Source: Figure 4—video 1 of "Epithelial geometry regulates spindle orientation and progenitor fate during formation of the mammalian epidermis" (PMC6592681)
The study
The authors film and fix embryonic mouse skin to ask what sets the orientation of divisions in the basal progenitor layer of the epidermis. They compare wild-type embryos with embryos mutant for the planar cell polarity gene Vangl2, and measure cell shape and division angle.

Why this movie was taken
It follows the outline of a basal cell before and through division, so that interphase shape and division orientation can be compared in the same cell. It shows a living E14.5 dorsal flank skin explant, wild type for Vangl2 (Vangl2WT; K14-Cre; mTmG). Green is membrane-GFP, marking cell outlines in cells where K14-Cre has acted; there is no nuclear marker. Single panel, planar (face-on) view of the basal layer. The methods give spinning-disc confocal Z-stacks every 10 min for 8–18 h at 37°C; the exact duration of this clip is not stated. No clock or scale bar is visible in the two frames seen.

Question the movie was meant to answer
How does the shape of a basal cell before division relate to the orientation in which it divides?

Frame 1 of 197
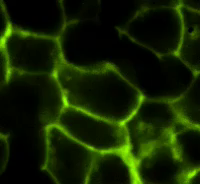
The basal layer of the embryonic epidermis is a sheet of progenitors resting on a basement membrane and joined side to side by cadherin-based junctions. At this stage it has to enlarge the skin surface and also supply the layers above, so the plane in which each progenitor divides matters. In other epithelia, a cell usually rounds at mitosis, and its spindle is positioned by cortical LGN/NuMA pulling on astral microtubules, often along the former interphase long axis. Planar polarity proteins such as Vangl2 could act on the spindle directly, or indirectly through cell shape and packing. This wild-type explant gives the baseline for separating those possibilities.

The progenitors are now tightly packed and far from uniform in shape. A large, irregular cell at the centre is drawn out along one axis, and a narrower neighbour lies alongside it, elongated in nearly the same direction; other cells are closer to square or polygonal. Their angular corners and lack of cleavage furrows suggest interphase, although without a nuclear marker early mitosis cannot be excluded. Membrane-GFP is uneven: dark areas probably hold cells without K14-Cre recombination, and broad bright contacts may be membranes sloping through the focal plane. Which cell will divide is not yet evident.

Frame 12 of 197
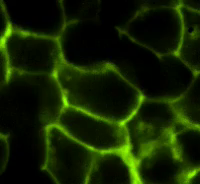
The basal sheet did not visibly change over this interval: the large central progenitor keeps its elongated, angular outline, its narrow neighbour stays aligned beside it, and every junction and vertex I can follow holds its place. No cell rounds, furrows or exchanges neighbours.

This stillness should not be read as proof of a mechanically quiet tissue. At one stack every 10 min, 197 separate time points would last about 33 h, longer than the 8–18 h of filming, so each time point is probably held over several movie frames, and this stretch may show only a single one. Even the small irregularities along the membranes are unchanged, which fits that reading. What the interval does provide is a reference shape: the central cell's present long axis is the one against which any later division can be compared.

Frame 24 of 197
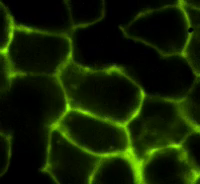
The basal progenitors are remodelling their outlines while keeping their neighbours. The squarish cell beside the central one has widened, and the border they share now slants and bows. The central cell's far end has become slightly more curved, but the cell keeps its long axis and its contact with the narrow neighbour, which looks a little plumper. Junctional actomyosin tension, pressure from adjoining cells and drift of the explant could all contribute. Part of the change is probably a small shift in focal depth, since a diffuse membrane patch near the narrow cell has resolved into a crisp arched border.

The sheet changes in one abrupt step and is still on either side of it, which supports the idea that each time point is held over many movie frames. If each hold is about 15 frames and represents 10 min, the clip spans roughly two hours. The central cell's softer contour could precede mitotic rounding, but ordinary interphase fluctuation explains it equally well; no cell has yet rounded fully or furrowed.

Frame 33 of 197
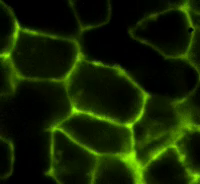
The central progenitor has become broader and less elongated in this plane, an early hint that it may be preparing to divide. Its border with the unlabelled neighbour, previously flat to slightly dented, now bulges outward, while its length shortens slightly, from about 1.8 to 1.6 times its width. In other epithelia, entry into mitosis brings cortical actomyosin contraction and rising osmotic pressure, which push side borders outward like this. However, the cell keeps clear corners and a recognisable long axis, and its area in this plane hardly changes, so an interphase fluctuation, relaxation of the unlabelled neighbour or a change in focal level could give the same outline.

The narrow neighbour keeps the area and width it had gained, but its lower border is straighter and one end tapers to a point, so it has been reshaped without giving up space. The cell on the other side has blurred borders, probably from membranes tilting through the plane. The sheet also shifted together, which is drift rather than rearrangement, and the central cell keeps its labelled neighbours. The change is again one abrupt step, in keeping with a hold of about 15 frames.

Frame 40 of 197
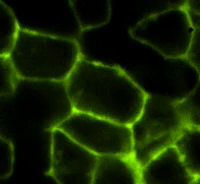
The basal sheet did not visibly change over this interval. The central progenitor keeps the broader outline it had already reached, still bulging toward its unlabelled neighbour, with sharp corners and a recognisable long axis; its narrow neighbour keeps the same taper. The match extends to small irregularities along the membranes, so this is most likely a single time point held over several frames, and it says nothing about whether the tissue was still or moving.

For the same reason, the bulge's persistence here is not independent evidence that the cell is entering mitosis. If it is, the next time point should show the corners softening and the cell approaching a circle; if it is an interphase fluctuation or a focal shift, the border could flatten again. For now, the cell still has an axis that can be compared with any later division.

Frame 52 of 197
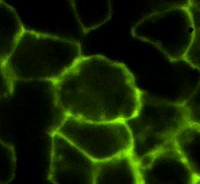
The central progenitor has rounded up, almost certainly entering mitosis. Its angular corners have given way to a broad, rounded outline that covers nearly a fifth more area in this plane and presses into its neighbours: the squarish cell's shared border is now indented and the narrow neighbour's upper border is cupped. This is the outcome predicted if the earlier bulge was the start of rounding, so that reading gains support over interphase fluctuation. Cortical actomyosin tension and rising osmotic pressure, known from other mitotic cells, probably drive it.

The cell's membrane is now thick and scalloped, with short inward folds, even where it faces the unlabelled neighbour, so the folds probably belong to the cell itself: slack membrane over a contracting cortex, or curved membrane sloping through focus. It keeps contact with its labelled neighbours, so rounding has not freed it from the sheet. The change is one abrupt step, perhaps within a single 10-min interval. Rounding is not complete: the cell is still about 1.3 times as long as it is wide, in roughly its former direction, but without a furrow or spindle marker the division axis is unknown.

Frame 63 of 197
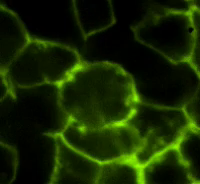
The central progenitor is still rounded and has moved closer to a circle, its former long axis shortening while its width hardly changes. This second consecutive rounded time point strengthens the case for mitosis over a passing fluctuation. Probably a stiff, contractile cortex under raised osmotic pressure is holding this shape against the surrounding cells. The squarish neighbour has become more lens-shaped, perhaps yielding to that pressure, though it could be reshaping on its own.

The rounded cell's membrane is now patchier, with bright clumps near its junctions and a faint stretch facing the narrow neighbour. That stretch is more likely a membrane tilting through focus than a lost contact, since other borders have also blurred or sharpened.

No paired ingression cuts across the cell, so the small pocket near one junction is better read as a fold than a furrow. With little elongation left, the present outline is a weak guide to division orientation; the interphase axis remains the useful comparison.

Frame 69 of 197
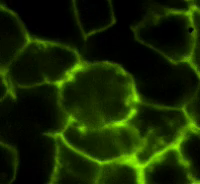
The basal sheet did not visibly change over this interval. The central progenitor remains rounded and unfurrowed among the same labelled neighbours, and the membrane clumps and the small pocket beside the narrow neighbour are the same in every detail. A living mitotic cortex would hardly keep such fine irregularities fixed, so this is almost certainly the previous time point still being held. It therefore doesn't show that the cell has paused in metaphase, and adds nothing to how long it has been round.

The division axis is still open. The spindle is probably being assembled or positioned now, but membrane-GFP doesn't report it, and the faint haze inside the cell, which could be internal membranes or out-of-focus surface, should not be read as a spindle or metaphase plate. The next informative sign would be elongation or paired ingression of the membrane, to be compared with the long axis the cell had in interphase.

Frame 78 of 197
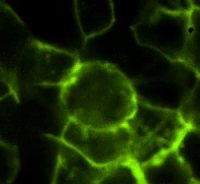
The central progenitor is still in its rounded, presumably mitotic state, and parts of its surface look more even. At its far end the clumps and gaps have merged into a continuous curve, as expected if cortical tension and internal pressure hold the membrane taut. Facing the unlabelled neighbour, however, the membrane has become broader and fainter without becoming less irregular, so the softer look there is more likely tilt or a change of focal level than tightening. If each hold is one 10-min stack, this third rounded time point means at least about 20 min of rounding, compatible with prometaphase or metaphase, though membrane-GFP cannot tell which.

The border with the narrow neighbour is again continuous, supporting the view that its earlier faintness was membrane tilt rather than lost contact. The small pocket now appears as a spur pointing out into that neighbour, so it is not a furrow. Several surrounding borders have blurred, probably by tilting out of focus, so their neighbours' shapes are less reliable here. The near-circular outline still doesn't reveal a division axis.

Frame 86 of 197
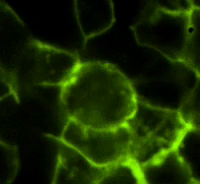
The basal sheet did not visibly change over this interval. The central progenitor stays rounded, with no elongation or paired ingression, and the spur into its narrow neighbour and the small clumps along its membrane are identical throughout. This is most likely the same time point still being held, so it adds nothing to the estimate of at least about 20 min of rounding and does not show a metaphase pause.

The held view does show how the cell sits in the sheet: membrane-GFP is about twice as bright where the cell meets the squarish neighbour as where it faces the unlabelled one, where the outline is fainter and more diffuse. Two apposed membrane-GFP surfaces would probably add their signals at the first border, so this brightness need not mean stronger adhesion or a polarised cortex, and it should not be taken as a cue for the spindle. The division axis remains undetermined.

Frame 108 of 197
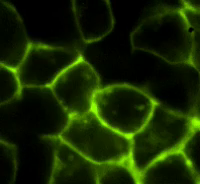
The central progenitor has divided within the plane of the basal layer, which confirms that its rounding was mitotic. It first appeared as two rounded daughters separated by a deep constriction, so the furrow, presumably driven by an actomyosin ring, closed too fast to be caught between time points. Together the daughters span about 1.4 times the rounded mother's length, so anaphase pushed both ends outward. One lies against the squarish cell and the other toward the mother's far end, on a line within about 10° of her interphase long axis. The orientation therefore survived near-complete rounding, probably through a retained cortical or junctional cue. The narrow neighbour's long axis is almost parallel, however, and in embryonic skin planar divisions are reported to align with neighbouring cells' long axes (PMC5431842); one cell cannot separate these.

During cleavage, the narrow neighbour pushed a wedge toward the furrow, briefly covering more area, and the daughters' membranes were thick and lumpy, perhaps from blebbing that relieves cytokinetic pressure. By the next time point the daughters had smoother, more angular outlines and a short shared border, suggesting they are relaxing and building a new junction. The narrow neighbour has shrunk back most of the way but still touches both daughters.

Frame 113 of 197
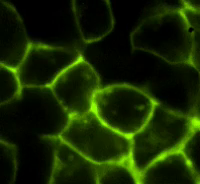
The basal sheet did not visibly change over this interval. Both daughters keep the same outlines, short shared border and contact with the narrow neighbour, and even the small internal puncta stay put, so this is most likely one time point still being held. It therefore doesn't show that the daughters have stopped relaxing or that their new junction is stable.

The held view does show how the division site is joined to the sheet. Membrane-GFP is brightest where the two daughters meet the narrow neighbour, at one end of their shared border. Three labelled membranes converge there, which may be enough to explain the signal; a midbody or membrane gathered during furrowing could add to it, but no marker separates these. The first daughter's border with the narrow neighbour is diffuse, while the second's is crisp, probably because the former slopes through the focal plane, so a comparison of daughter sizes here would be unreliable.

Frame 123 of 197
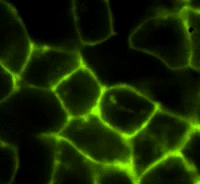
The two daughters are settling into the sheet as polygonal epithelial cells, as expected when mitotic cortical tension falls and junctions take over cell shape. The daughter beside the squarish cell now has straight sides meeting at distinct corners. Their shared border has become a crisp, nearly straight line, and the notch facing the unlabelled neighbour is shallower, probably because the new junction is maturing.

That daughter also looks smaller in this plane, while the squarish cell now extends past its corner along the unlabelled neighbour. The squarish cell may be recovering space, although a focal shift could contribute. The daughter's border with the narrow neighbour has sharpened, supporting the earlier view that it was tilted. The bright site where both daughters meet that neighbour persists, so it is not transient, but a midbody remains unproven.

Inside the other daughter, a clump of labelled membrane now lies near the new border, possibly endosomal. Both daughters remain side by side in this plane, still separated roughly along the mother's interphase axis.

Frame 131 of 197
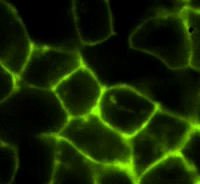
The basal sheet did not visibly change over this interval. Both daughters keep their corners, their straight shared border and the bright site where they meet the narrow neighbour, and the membrane clump inside the second daughter has not moved. Endosomes would normally shift within minutes, so this is almost certainly the same time point still being held. It cannot show that the new junction has stabilised or that the clump is a static structure.

The held view does show that the narrow neighbour, at its end away from the second daughter, tapers into a diffuse tongue of membrane reaching into unlabelled territory. The tongue has been there since the mother was rounded, so cleavage did not trigger it. It leaves from the corner the narrow neighbour shares with a labelled cell on its other side, so either cell could own it, and it could be a thin protrusion or a side membrane sloping through focus; one plane cannot separate these. The faint streak inside the second daughter is probably internal membrane or a surface fold, and gives no sign of another division. Both daughters still lie side by side roughly along the mother's interphase axis.

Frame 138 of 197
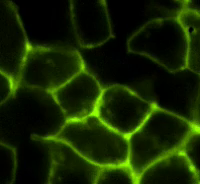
The two daughters are still adjusting to the sheet, while keeping their shared border and the same labelled neighbours. Both cover less area in this plane, the second losing about a tenth and the first less, while the squarish cell gains about a tenth and its border with the first daughter, previously bowed slightly outward, now dents inward. The squarish cell therefore seems to be recovering space as the daughters' pressure falls, though a focal shift could mimic part of this. The first daughter keeps a slightly longer contact with the narrow neighbour, and its side facing the unlabelled neighbour, previously straight, now bows outward, so its polygonal outline was not final.

The membrane clump and faint streak inside the second daughter are gone, so neither was a lasting feature of this plane; mobile endosomes or a passing fold are both possible. The bright site at the end of the shared border persists. The tongue at the narrow neighbour's tapered end is longer and better defined, favouring a thin protrusion without excluding a tilted membrane. The daughters remain separated roughly along the mother's interphase axis.

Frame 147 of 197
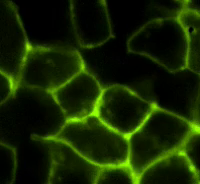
The basal sheet did not visibly change over this interval. Both daughters keep their outlines and shared border, and the narrow neighbour's tongue and the faint puncta inside the cells stay exactly in place, so this is almost certainly one time point still being held. It therefore cannot show that the daughters have stopped giving up space or that the tongue is stable.

The held view does show that the daughters' shared border is uneven: membrane-GFP is thick and bright toward the narrow neighbour and thinner toward the unlabelled cell. The narrow neighbour still points a small corner at the bright end, where it earlier pushed a wedge toward the furrow. In other epithelia, neighbours' membranes are drawn in with the furrow and then yield to a new daughter–daughter junction; this corner may be a remnant of that process. Overlapping or tilted membranes could produce the same brightness, and no junction or midbody marker can decide.

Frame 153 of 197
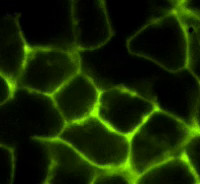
The daughters are still changing shape, but their areas in this plane now stay within about 2%, so the earlier loss of space has paused. The second daughter has lengthened slightly and its rounded face toward the unlabelled neighbour has flattened, giving it a more angular outline. The first has straightened: the squarish cell's dent in it has gone, its corner there has slid along the squarish cell's border, and its bowed free side is straighter. The outer end of their shared border has moved back toward the first daughter. Both probably have soft, post-mitotic cortices pulled by still-balancing junctions, although several borders have sharpened or blurred, so a focal shift may contribute.

The bright site at the inner end of the shared border is now a compact wedge, while the narrow neighbour's corner there has flattened. That would fit withdrawal of a remnant drawn in during furrowing, but a midbody or overlapping membranes remain possible. The tongue at the narrow neighbour's tapered end persists as a thinner, crisper process. The division axis is unchanged.

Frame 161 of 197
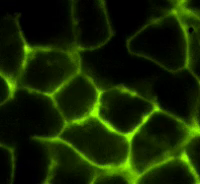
The basal sheet did not visibly change over this interval. Both daughters keep the same outlines, shared border and compact bright wedge beside the narrow neighbour, and that neighbour's tongue has neither extended nor withdrawn. Even the faint puncta inside the second daughter, next to the shared border, stay in place, so this is almost certainly one time point still being held. It cannot show that the daughters have stopped reshaping or that the wedge is a lasting structure.

The held view does refine how membrane-GFP should be read. The second daughter's border with the narrow neighbour is much brighter than the first daughter's border with the squarish cell, although each should contain two labelled membranes. Simple doubling therefore cannot explain all the differences; membrane tilt, folding or unequal reporter levels probably contribute, and stronger adhesion cannot be inferred. The daughters still lie side by side roughly along the mother's interphase axis.

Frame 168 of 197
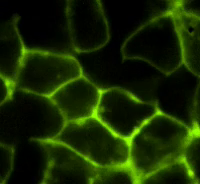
The daughters and their neighbours are still reshaping without exchanging labelled contacts. The first daughter has become flatter and covers about 5% less area in this plane, but the squarish cell did not take that space: their shared border now bows from the daughter into the squarish cell, whose area is unchanged. The first daughter's edge toward the unlabelled cell on its other side curves slightly inward, so that cell may be the one gaining room, or the daughter may be growing in depth instead. The second daughter's free side, nearly straight before, now bulges near the shared border and dents near its far corner.

Across the unlabelled territory, another labelled cell has developed a concave edge too. An unlabelled cell pushing outward could dent both, but local junctional tension or a focal shift fits as well, since the squarish cell's far corner sharpened at the same time.

The bright wedge at the inner end of the daughters' shared border is smaller but persists, and that border is straighter. This suits a maturing junction, though midbody and membrane overlap remain unresolved. Despite this continued reshaping, the daughters stay aligned roughly along the mother's interphase axis, so the orientation set at division is holding.

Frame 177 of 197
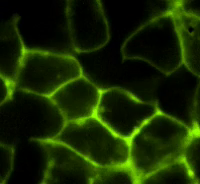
The basal sheet did not visibly change over this interval. Both daughters keep their outlines, shared border and small bright wedge, and the first daughter's border still bows into the squarish cell. The single punctum inside the squarish cell stays in place too, so this is almost certainly one time point still being held, and it cannot show that the reshaping has stopped.

The held view does show a difference between the sisters: the first daughter's interior carries a faint membrane-GFP haze, about twice as strong as the second's. Both inherited the same recombined reporter, so labelling status is unlikely to explain this. More probably the first daughter's upper or lower surface lies closer to the focal plane, because it is shallower or sits at a slightly different height; unequal internal membrane is also possible. The daughters clearly share this basal plane, but a slight tilt of the division out of it cannot be excluded from one face-on view. Within the plane, they remain aligned roughly along the mother's interphase axis.

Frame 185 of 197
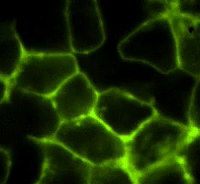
The daughters are still adjusting to their neighbours, and some of the earlier deformation has reversed. The second daughter's dent near its far corner has smoothed out, and the labelled cell across the unlabelled territory has lost some of its concavity and its sharp corner. Their joint recovery fits an unlabelled cell easing its push, though a focal shift could also explain it. The first daughter, flattened before, has grown taller and narrower without changing area, and the bow in its border with the squarish cell has eased. The squarish cell's free side has straightened, and its far corner again meets a labelled cell beyond; the two had already appeared to touch before the last time point, so this is a contact returning to view rather than a new neighbour.

The daughters' shared border has shortened slightly at its outer end, within the range it has covered since the junction formed, and the bright wedge at its inner end persists. The second daughter's corner farthest from that border has thickened, probably where membranes tilt, since the adjoining border blurred too. The sisters remain aligned roughly along the mother's interphase axis.

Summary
Basal progenitors form a junction-linked sheet, and each must divide without breaking it. The clip has no clock, but it changes in twelve abrupt steps about 15 frames apart; if each is one 10-min stack, it spans two hours. The central progenitor began angular and elongated (frames 1–24), then broadened by frame 33. It had rounded by frame 52, about 30 min in, covering nearly a fifth more area while keeping its labelled neighbours. Cortical tension and osmotic pressure probably drove this, as in other mitotic cells. It stayed round for at least about 20 min (frames 52–86). Between frames 86 and 108, about an hour in, it cleaved within the plane into two daughters that together spanned about 1.4 times its rounded length. They became more polygonal by frame 123, sharing a short, straightening junction. Both then lost area in this plane, until together they covered about as much as the interphase mother, while the squarish cell recovered space by frame 138. Through frame 185 they kept reshaping side by side, the narrow neighbour touching both, so the sheet absorbed the division.

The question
The movie answers partly. In this wild-type cell, nearly twice as long as wide in interphase, the daughters separated within about 10° of the mother's interphase long axis: compare frames 1–24 with 108, an arrangement still present at 147 and 185. Because the cell was nearly circular at frames 63–86, the orientation probably depended on a cue set earlier rather than on its shape in metaphase. Retained junctional landmarks are one candidate: in Xenopus tissue, the positions of tricellular junctions predict division orientation best (PMC6381790). The neighbour is another: the narrow cell's long axis is almost parallel to the mother's, and planar divisions in embryonic skin are reported to follow neighbouring cells' long axes, a relation lost in Celsr1 and Fz6 mutants (PMC5431842). Shape therefore predicted orientation here but is not shown to cause it: this is one cell, the spindle is unlabelled, and planar polarity could influence both. The Vangl2 comparison and tilt out of the plane cannot be judged from this clip.

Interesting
1. The narrow neighbour pushed a wedge toward the furrow, and a bright membrane site persisted there to frame 185. It could be a midbody or a remnant of neighbour membrane drawn in during cleavage. The wedge is fairly certain, the site's identity is not. Mosaic two-colour membranes with midbody and E-cadherin markers would test this.

2. The mitotic membrane was scalloped at frame 52, and by frame 78 one end had become smooth and continuous. The folds could be slack membrane stored during rounding, then drawn taut. Confidence is low, since the face toward the unlabelled neighbour only grew fainter and broader, as a focal shift would make it. Faster, finer Z-stacks with a myosin reporter, with and without myosin inhibition, would help.

3. A tongue of membrane extended from the narrow neighbour's tapered end into unlabelled territory. It was visible from frame 63, while the mother was still round, and persisted to frame 185, so it is not a response to cleavage; it may be a protrusion made as the rounding cell pressed on its neighbours. Confidence is low, because a tilted side membrane could look similar and an adjoining labelled cell could own it. Three-dimensional reconstruction with an F-actin reporter, comparing cells beside and away from divisions, would test it.

